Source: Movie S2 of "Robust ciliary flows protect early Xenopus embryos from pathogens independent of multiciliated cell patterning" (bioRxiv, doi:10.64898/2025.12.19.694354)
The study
The skin of the early Xenopus laevis embryo carries multiciliated cells whose cilia beat and move fluid. The authors culture flat, transparent pieces of embryonic epidermis (explants), measure cell positions, ciliary beating and fluid flow, and use these data to build a numerical flow model. Some explants are treated with axitinib, a Kit receptor inhibitor, to disturb the spacing of the multiciliated cells.

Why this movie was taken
It is part of the description of flow over explants. Fluorescent polystyrene beads (1.0 µm, red-fluorescent, shown in grey) were added to the medium as flow tracers. They were filmed with an inverted microscope and a 20X objective, with the focal plane 20 µm above the epithelial surface. The tissue and cilia are not labelled. Flow analysis in the paper used explants after 6 days of culture; the caption does not say whether this one was untreated or axitinib-treated. Single panel, 99 frames, about 10 ms apart; the printed clock runs from 0 to 1.029 s. Scale bar 50 µm.

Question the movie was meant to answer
How do tracer beads move close to the ciliated surface, both within the imaged plane and relative to it?

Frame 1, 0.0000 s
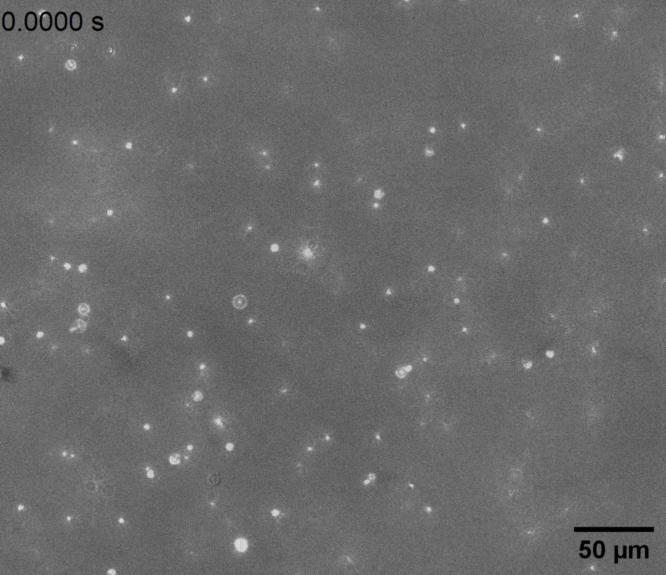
The system is a sheet of Xenopus embryonic skin driving the water above it, and here we see only the water, through its tracer beads. In this epidermis, multiciliated cells sit spaced among mucus-secreting goblet cells, ionocytes and small secretory cells. Each carries roughly a hundred or more motile cilia, in which dynein slides microtubule doublets to produce a fast effective stroke and a recovery stroke closer to the surface. At this scale viscosity dominates and a symmetric stroke would give no net transport, so flow depends on that asymmetry and on cells sharing a beat direction. In the embryo, the flow sweeps mucus and particles along the skin.

The focal plane, 20 µm above the epithelium, probably lies just beyond the ciliary tips, where each cell's pumping should still be felt locally. The movie tests whether fluid there only slides along the tissue or also moves toward and away from it.

For now, beads are suspended through most of the field but are clearly sparser toward the lower right, so that part of the flow will be poorly sampled. Sharp points lie near focus, while discs and rings are beads at other heights, so changes in their appearance can report vertical motion. A single frame cannot show whether cilia are beating, the flow direction, or where the multiciliated cells lie.

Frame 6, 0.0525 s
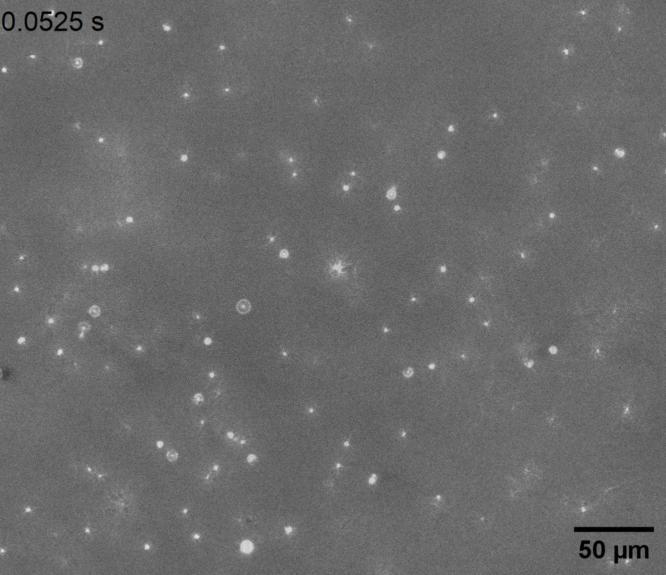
The ciliated epidermis is actively pumping: cilia are not visible, but in about 50 ms (roughly one or two beats, judging by typical Xenopus rates) many beads travel together across the field, some by 30 µm or more. That is several hundred µm/s, whereas Brownian motion would shift a 1 µm bead well under a micrometre. The stream fans out, heading obliquely one way through the lower left and centre and bending the opposite way in the upper right, so the pumping is directional but not uniform.

Speed also differs sharply among beads that look like neighbours. Sharp points sweep past several ringed, out-of-focus beads that move only a few micrometres, and close pairs separate. This suggests strong shear with height above the tissue, probably because ciliary drive fades with distance, though lateral variation around unseen multiciliated cells may contribute. Most trackable beads keep a similar focus, so vertical flow is not yet clear.

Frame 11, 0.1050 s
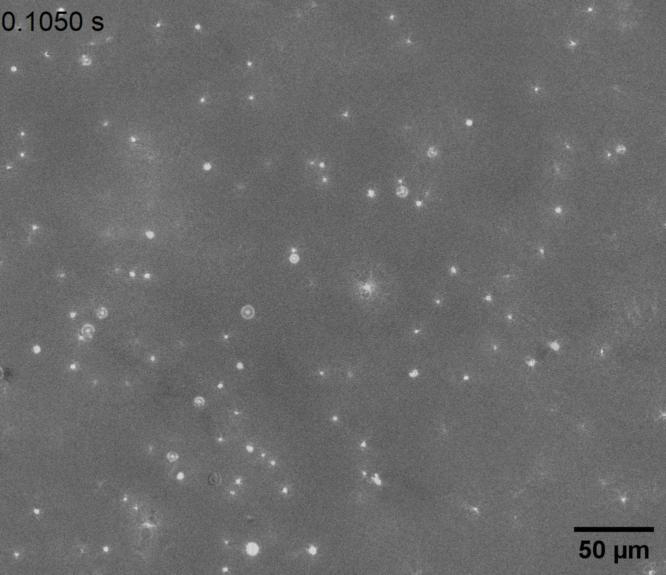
The multiciliated epidermis keeps driving the same fanned-out stream, but the push reaching individual beads is uneven in time. One compact bead in the lower-left stream goes from roughly 300 to over 800 µm/s within about 40 ms, then slows, while beads nearby peak at other moments. Probably each bead feels the pulsed strokes of the nearest cells, which are not all in phase; drifting between fast and slow layers could also contribute.

Shear persists: a bead overtakes an almost stationary ring, and a short row of three is drawn out to about twice its length.

Vertical movement now has some support. A compact bead in the upper centre-right opens into a ring while slipping about 5 µm back against its forward-moving neighbour, a ring that advances about 7 µm without changing focus. In the lower-left stream, a disc instead tightens to a spot as it quickens from about 100 to 900 µm/s. Fluid may therefore be moving both toward and away from the tissue, perhaps with brief recovery-stroke backflow, but focus alone does not reveal which bead rises or sinks.

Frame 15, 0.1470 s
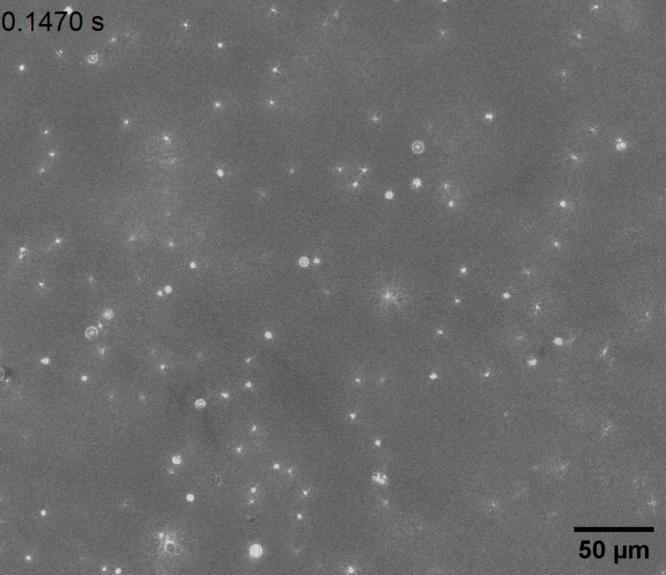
Ciliary pumping is moving fluid vertically as well as along the skin, and a bead's speed changes with its height. The best case is a ringed bead left of centre: it barely moves for about 20 ms, then tightens to a compact spot while accelerating to about 1000 µm/s, covering nearly 20 µm. Nearby beads also quicken, but much less, so a local stroke may help, yet the change of focus suggests that it mainly crossed into a faster layer.

In the upper centre-right, the two earlier beads now change focus in opposite senses. The forward-moving ring tightens to a disc and advances about 10 µm, while the opening ring retreats about 9 µm over roughly 30 ms. That retreat is too long to be simply the brief backflow I suggested; a local recirculation is also plausible.

Several rings remain slow, whereas a blurred starburst travels about 15 µm. If these patterns mark opposite sides of focus, the slow layer may be nearer the cilia, but this is unproven.

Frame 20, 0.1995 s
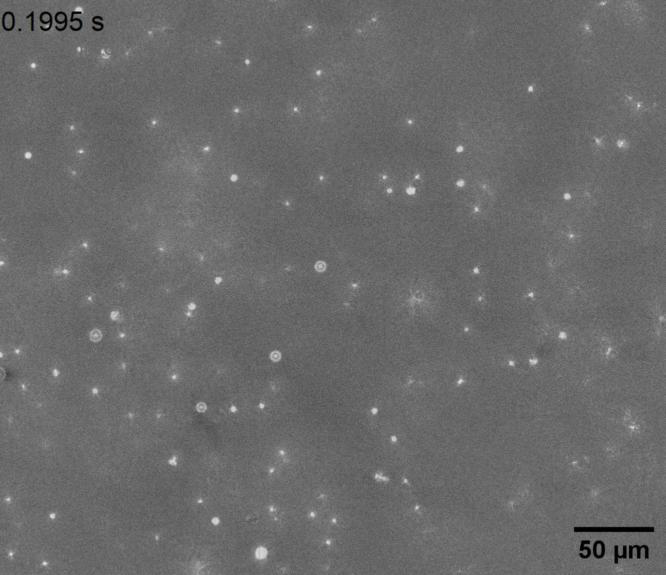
The retreat I suggested might be a local recirculation now looks more like one phase of a pulsed ciliary drive. In the upper centre-right, the ring that had slipped back reverses, surges forward and tightens to a spot, moving about 26 µm, most of it within roughly 20 ms. The compact bead about 20 µm away, which scarcely changes focus, lurches forward almost together with it, then both slow. Their shared timing suggests a local effective stroke. The same bead had also moved forward near 0.05 s and, slightly, near 0.11 s, so its forward phases come about 55–60 ms apart, or roughly 17 Hz. In the study's companion movie, cilia on an explant beat at about 16–18 Hz, so this rhythm is probably the ciliary beat, although three phases of one bead are few.

Near the centre, another bead shows height and speed coupled the opposite way: it slows from about 550 to 100–200 µm/s as it opens into a ring. Vertical flow therefore probably exchanges fluid between fast and slow layers, while shear carries a compact bead from 8 to nearly 25 µm away from its ringed neighbour. The overall fan-shaped stream persists.

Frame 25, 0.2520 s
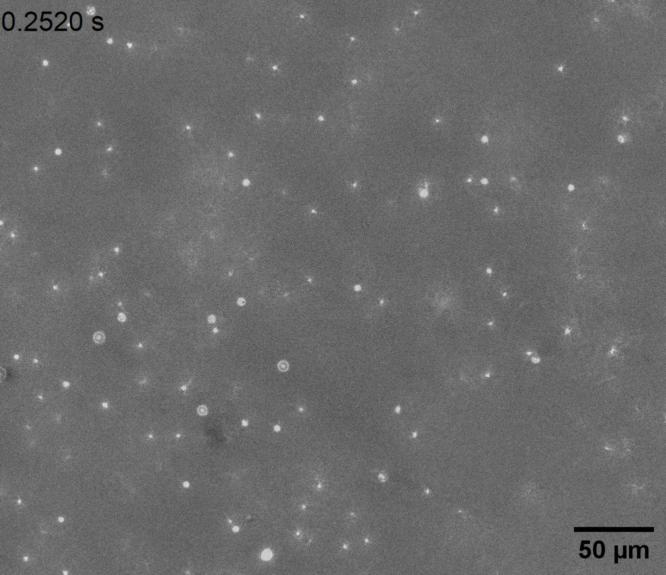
Ciliary pumping is still local and pulsed, and height above the tissue explains only part of a bead's speed. The central ringed bead, probably the one that slowed as it opened earlier, now tightens to a spot and accelerates from 100–200 to about 1,000 µm/s. Its reversal suggests a repeated vertical excursion, rather than one-way rise or sinking. Yet a compact bead to its left also quickens in the last 20–30 ms, from about 300 to 500 µm/s, while beginning to open into a ring. Focus change therefore does not dictate speed as simply as I implied; a shared push from nearby cilia probably adds to layer crossing.

Shear remains strong: in the upper centre-right, three beads advance about 20–30 µm while a brighter neighbour moves only 8 µm. Two catch up with it, and the third pulls away. Their overlap need not mean contact, since they may lie at different heights. Several rings still barely move, and the fan-shaped stream persists.

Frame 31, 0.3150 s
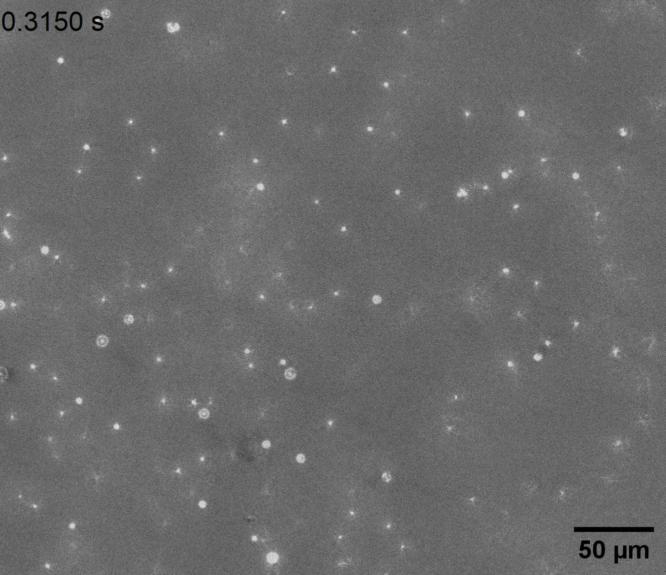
The ciliated skin is delivering its push as brief local pulses that start and stop out of step across the tissue. Left of centre, three neighbouring beads quicken together from about 0.273 s, the fastest exceeding 1,000 µm/s, and by 0.315 s all have slowed again. The bright object in the upper centre-right peaks slightly earlier, near 700 µm/s, while a bead lower in the left-hand stream speeds up only in the last 10–20 ms. At this scale fluid has almost no inertia, so flow follows ciliary force nearly instantly. The staggered peaks therefore probably reflect cells or ciliary patches beating out of phase.

Two of the surging beads tighten from discs to points, whereas the late accelerator opens into a disc, so height still modifies speed without setting it. Shear persists: the fastest bead covers about 46 µm and nears a ring that moved 7 µm, and on the right a point passes an almost stationary disc. Broad rings repeatedly being slow strengthens the idea of a slow layer on one side of focus, though which side remains unknown.

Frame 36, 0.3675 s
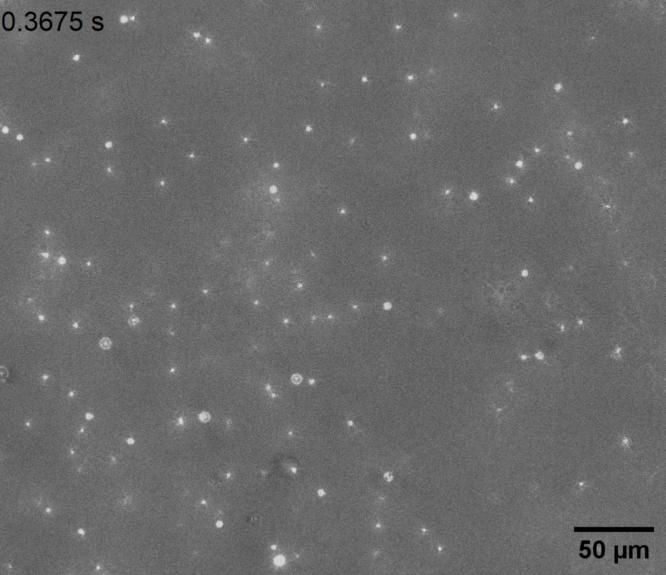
The ciliated skin keeps pumping the same fanned stream, and this interval gives the cleanest evidence that its drive changes with height. Left of centre, the bead that surged earlier crosses directly over the ring it was approaching, covering about 22 µm while the ring moves only 5 µm and is not swept along. Both occupy nearly the same spot above the tissue, so lateral differences between ciliated cells cannot easily explain the gap; stacked fast and slow layers can. A bright clump at the upper left also resolves into two beads, as expected if shear separates tracers that overlapped without sticking.

The passing bead quickens gradually from about 300 to 550 µm/s, roughly half its earlier peak, so successive pushes are probably unequal. Below it, two neighbouring discs tighten together while travelling about 24 µm, with fluctuating speed but no sustained surge. This suggests a shared vertical drift spanning at least 20 µm, although focus still does not reveal its sign.

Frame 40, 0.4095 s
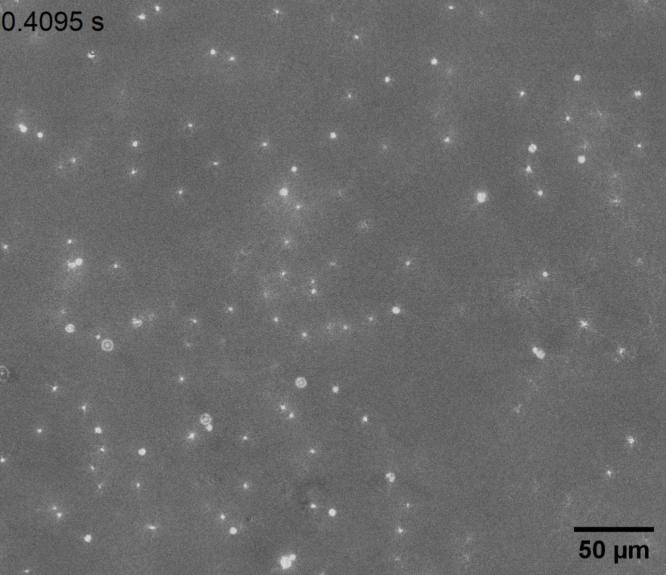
Ciliary pumping still shears the water in both arms of the fan, with fast layers sliding past slow ones at many sites. A compact bead emerges from behind a nearly stationary ring in the lower left, a second example of tracers crossing at one spot. In the upper centre-right, a bead travels about 21 µm to overlap a bright neighbour that moves only 5 µm.

The bead that crossed a ring left of centre pulls ahead from about 10 to 22 µm. It first drops to roughly 250 µm/s, then recovers to nearly 450 µm/s. After its earlier peaks, this renewed push suits repeated ciliary strokes, though the sampling is too coarse for a firm beat rate.

Beads at the left and upper right open from spots into discs or rings, so vertical exchange continues at separated places. The left one slows from about 650 to 400 µm/s as it opens, probably by leaving a faster layer, although a fading local stroke would also fit.

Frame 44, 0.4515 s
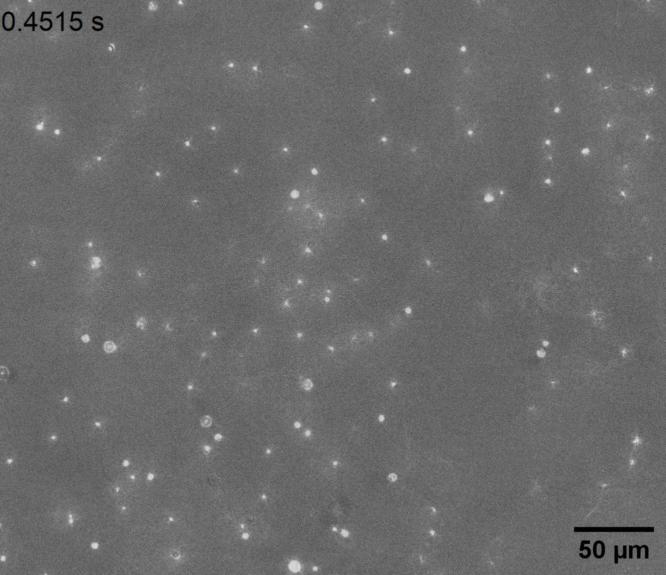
The multiciliated skin delivers another brief push in each arm of the fan, and here the pulse can be partly separated from height. In the upper right, a slow disc tightens to a point while accelerating from about 350 to 1,000 µm/s, then drops to roughly 450 µm/s by 0.4515 s while still a point. Entering a faster layer may explain its acceleration, but its slowing suggests that the local ciliary stroke faded. In the lower left, a bead peaks near 950 µm/s around 0.425 s and falls to about 400 µm/s with little focus change, again favouring pulsed drive.

The push is not uniform: a disc near the upper-right bead moves only about 5 µm against its 28 µm, and some lower-left neighbours keep their speed. Height and lateral distance from beating cells probably both contribute.

The bead overlapping the bright upper centre-right neighbour now emerges about 9 µm ahead, so shear carried it past without sticking.

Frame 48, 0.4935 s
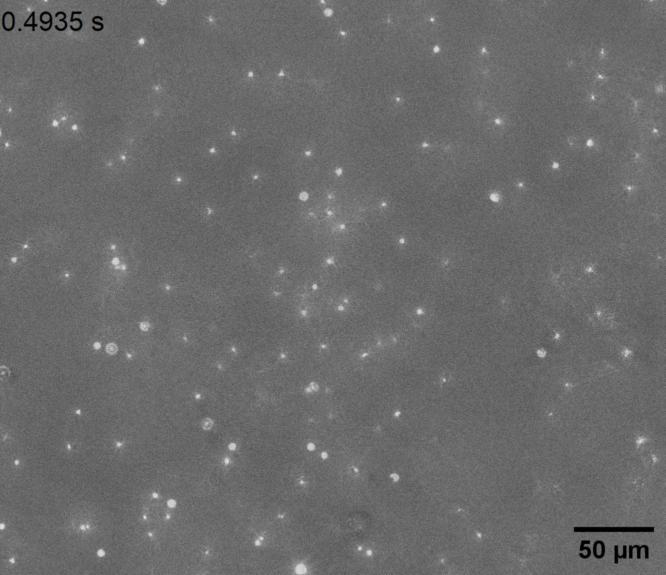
The multiciliated skin delivers a fresh local push in the lower-left stream, and here it can be separated from bead height. In a cluster of five beads spanning about 20–30 µm, two accelerate over the last 20 ms with opposite focus changes: one tightens from a disc to a point while rising from about 350 to 1,200 µm/s, and its neighbour opens from a spot into a disc while rising from about 150 to 800 µm/s. Crossing into one fast layer cannot easily explain both, so a shared ciliary stroke is the likelier cause. The push is graded: a third bead peaks slightly earlier and a fourth barely quickens. A surge here near 0.425 s would put pulses some 60 ms apart, compatible with a beat of 15–20 Hz, but these may be different beads.

Shear persists. A bead emerges from behind another almost stationary ring and moves about 12 µm ahead while the ring shifts less than 2 µm. In the upper right, two points travel roughly 35–40 µm past neighbours that move only 6–15 µm.

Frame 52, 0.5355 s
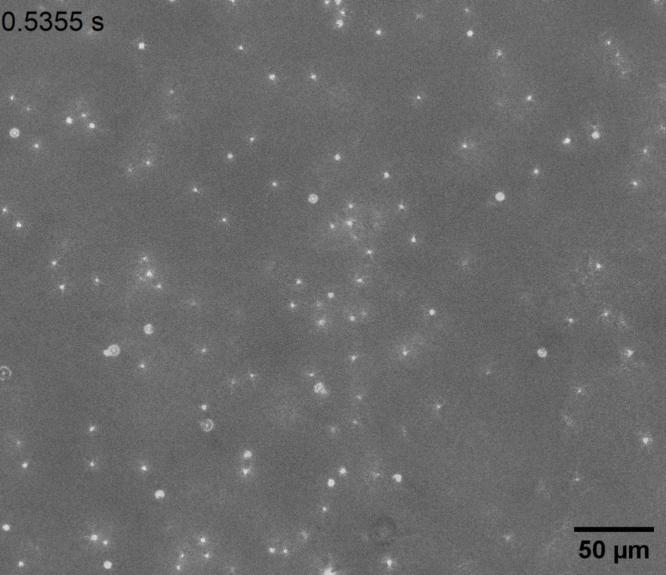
The multiciliated skin now drives fluid backward at one site while fluid overlapping it moves forward. In the lower-left stream, the bead that opened into a disc during the last push turns around and retreats about 12 µm over 30 ms, then starts forward again in the last 10 ms. A compact neighbour passes over it and advances about 40 µm, quickening to roughly 1,500 µm/s. The two overlap briefly, so I identify them by their focus. A surge, 30 ms of retreat and a renewed advance resemble the earlier reversing bead, and would fit effective and recovery strokes at about 15–20 Hz. If so, the disc probably lies nearer the cilia, where recovery strokes reach, although a local eddy would also fit.

Farther left, a disc tightens to a point as it quickens from about 360 to 700 µm/s. A close neighbour rises to a similar speed, suggesting a shared push. Other broad rings barely move, so the slow layer persists.

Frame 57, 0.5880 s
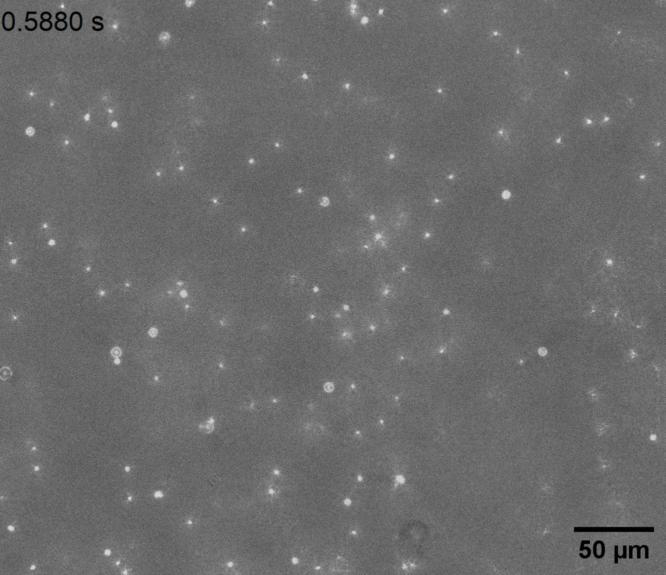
The ciliated skin shakes fluid back and forth at one site, now through a second cycle. In the lower-left stream, a disc, probably the bead that retreated earlier, edges forward, slips back about 7 µm until about 0.567 s, then returns almost to its starting point. Its forward turns are some 40–50 ms apart, compatible with a beat near 20 Hz. Repeated shuttling with almost no net transport favours alternating effective and recovery strokes over the steady eddy I allowed, though an unsteady eddy remains possible.

During the last 10–20 ms, a stacked pair farther along the stream also surges: the upper disc tightens to a point as it rises from about 200–400 to 950 µm/s, and its companion reaches about 600. In the upper left, a spot opens into a disc and drops from roughly 700 to 100 µm/s, probably entering a slower layer as its local push fades.

Near the centre, a point passes a ring, advancing about 27 µm to the ring's 6, so shear persists.

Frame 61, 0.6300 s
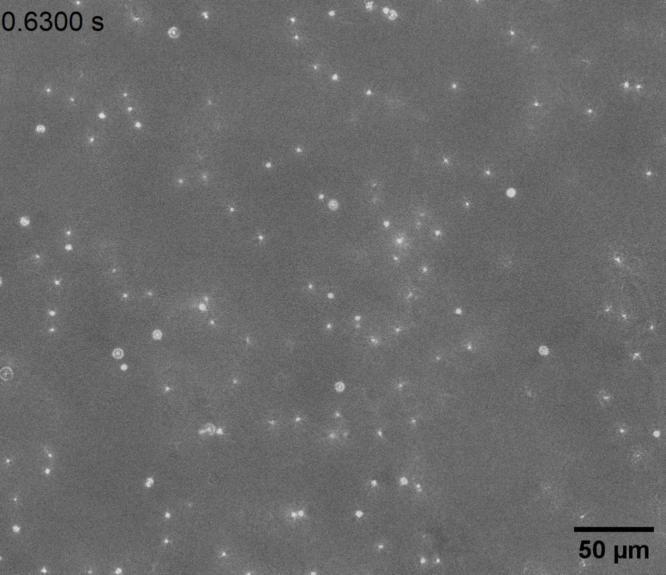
The ciliated skin pulls one bead backward for a third time, strengthening the case for alternating strokes. In the lower-left stream, the shuttling disc, probably the same bead, pauses and then retreats about 10 µm between roughly 0.599 and 0.620 s before stalling. Its successive retreats end some 40–60 ms apart, compatible with a 15–25 Hz beat. Meanwhile a compact bead passes over it and advances about 38 µm, reaching some 1,200 µm/s, so opposed flows probably lie at different heights.

The surge in the stacked pair farther along was brief: the upper bead peaks near 1,500 µm/s around 0.59 s, then both decay to about 300 µm/s, as expected when a stroke ends and viscosity leaves no coasting.

In the upper right, two neighbours surge about 20 ms apart but in nearly the same place. Each may be caught by a different phase of a local ciliary drive, or by a narrow fast zone. Height differences could also contribute, since nearby discs barely move.

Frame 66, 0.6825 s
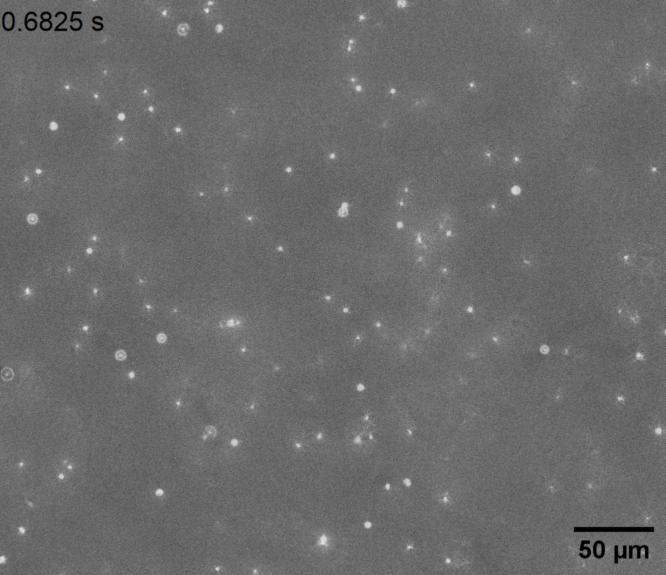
The ciliated skin stirs some fluid along brief loops as well as pushing it forward. Below the centre, a ringed bead barely moves for about 10 ms, then tightens to a point as it veers sideways and jumps forward, covering about 12 µm in one 10 ms step (roughly 1,200 µm/s). It then reopens into a disc, swings partly back sideways and slips slightly backward, ending about 13 µm ahead. One push therefore probably combines in-plane drive with a vertical excursion that partly reverses, although focus still does not give its sign.

In the lower-left stream, the disc that is probably the earlier shuttler surges about 20 µm, then retreats about 12 µm over the last 30 ms, a fourth backward phase. Its surge begins some 10 ms before the central one, consistent with ciliary patches beating out of phase.

Shear persists: left of centre, a compact bead leaves a stack and advances about 12 µm while the ring beneath moves only about 2 µm.

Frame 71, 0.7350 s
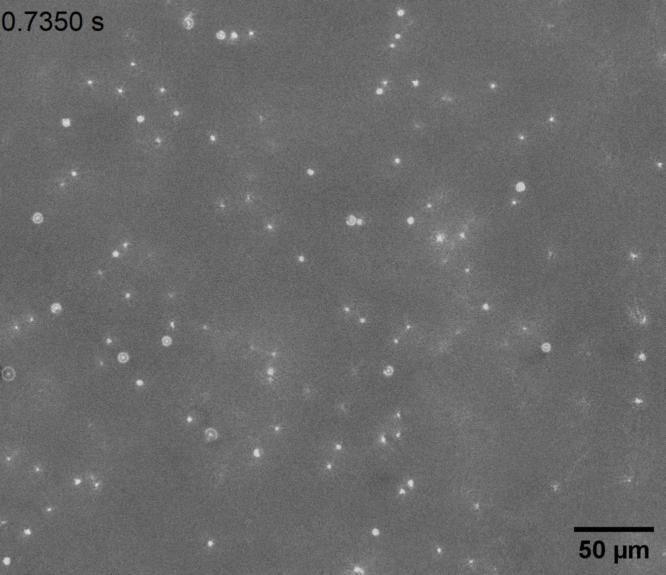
The ciliated skin sends three separate pushes through the lower half of the field, peaking one after another at sites roughly 90–150 µm apart. Below the centre, probably the same bead that looped earlier jumps about 10 µm in 10 ms, turns sideways, then opens from a disc into a ring and nearly stops, suggesting a repeated stroke with vertical displacement. Left of centre, a bright bead peaks near 1,200 µm/s at about 0.71 s, then falls to some 450, while a neighbour ahead holds about 500. In the lower left, the disc that is probably the earlier shuttler finally escapes: it tightens to a point while climbing from about 550 to 1,200 µm/s, is carried over 40 µm and is still accelerating at 0.735 s. Changing height probably released it from the alternating strokes into the through-stream, although a stronger local push would also fit. Such staggering suits patches beating out of phase, but three sites cannot show a travelling metachronal wave.

Shear persists: in the upper left, two points cross a disc that moves only about 4 µm. At the far left, a point opens into a ring and slows from about 700 to 350 µm/s, again fitting entry into the slow layer.

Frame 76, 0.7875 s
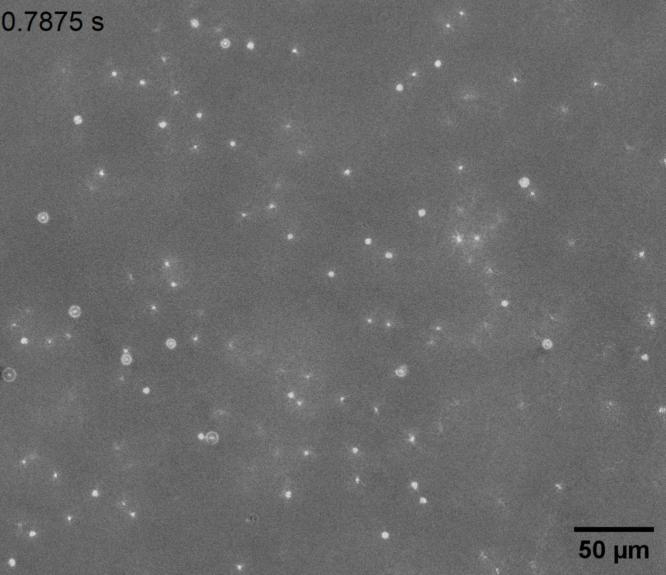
The multiciliated epidermis delivers one push shared by three beads around the centre. All peak at about 0.77 s: a ringed bead rises from roughly 100 to 630 µm/s while tightening to a spot, its companion reaches about 900 while opening from a point into a disc, and a third, some 35–40 µm away, reaches about 600. Their opposite focus changes argue again for a common ciliary stroke rather than entry into one fast layer. A disc only about 40 µm to the other side drifts obliquely the opposite way, so the fan probably divides here, as if neighbouring ciliated patches differ in beat direction.

Below the centre, a bead, probably the same one throughout, jumps about 20 µm in one 10 ms step (nearly 1,900 µm/s), then almost stops. Drive is not always so brief: left of centre, a disc holds about 900 µm/s for 40 ms and overtakes a point. A compact bead approaches an almost stationary ring, so shear persists.

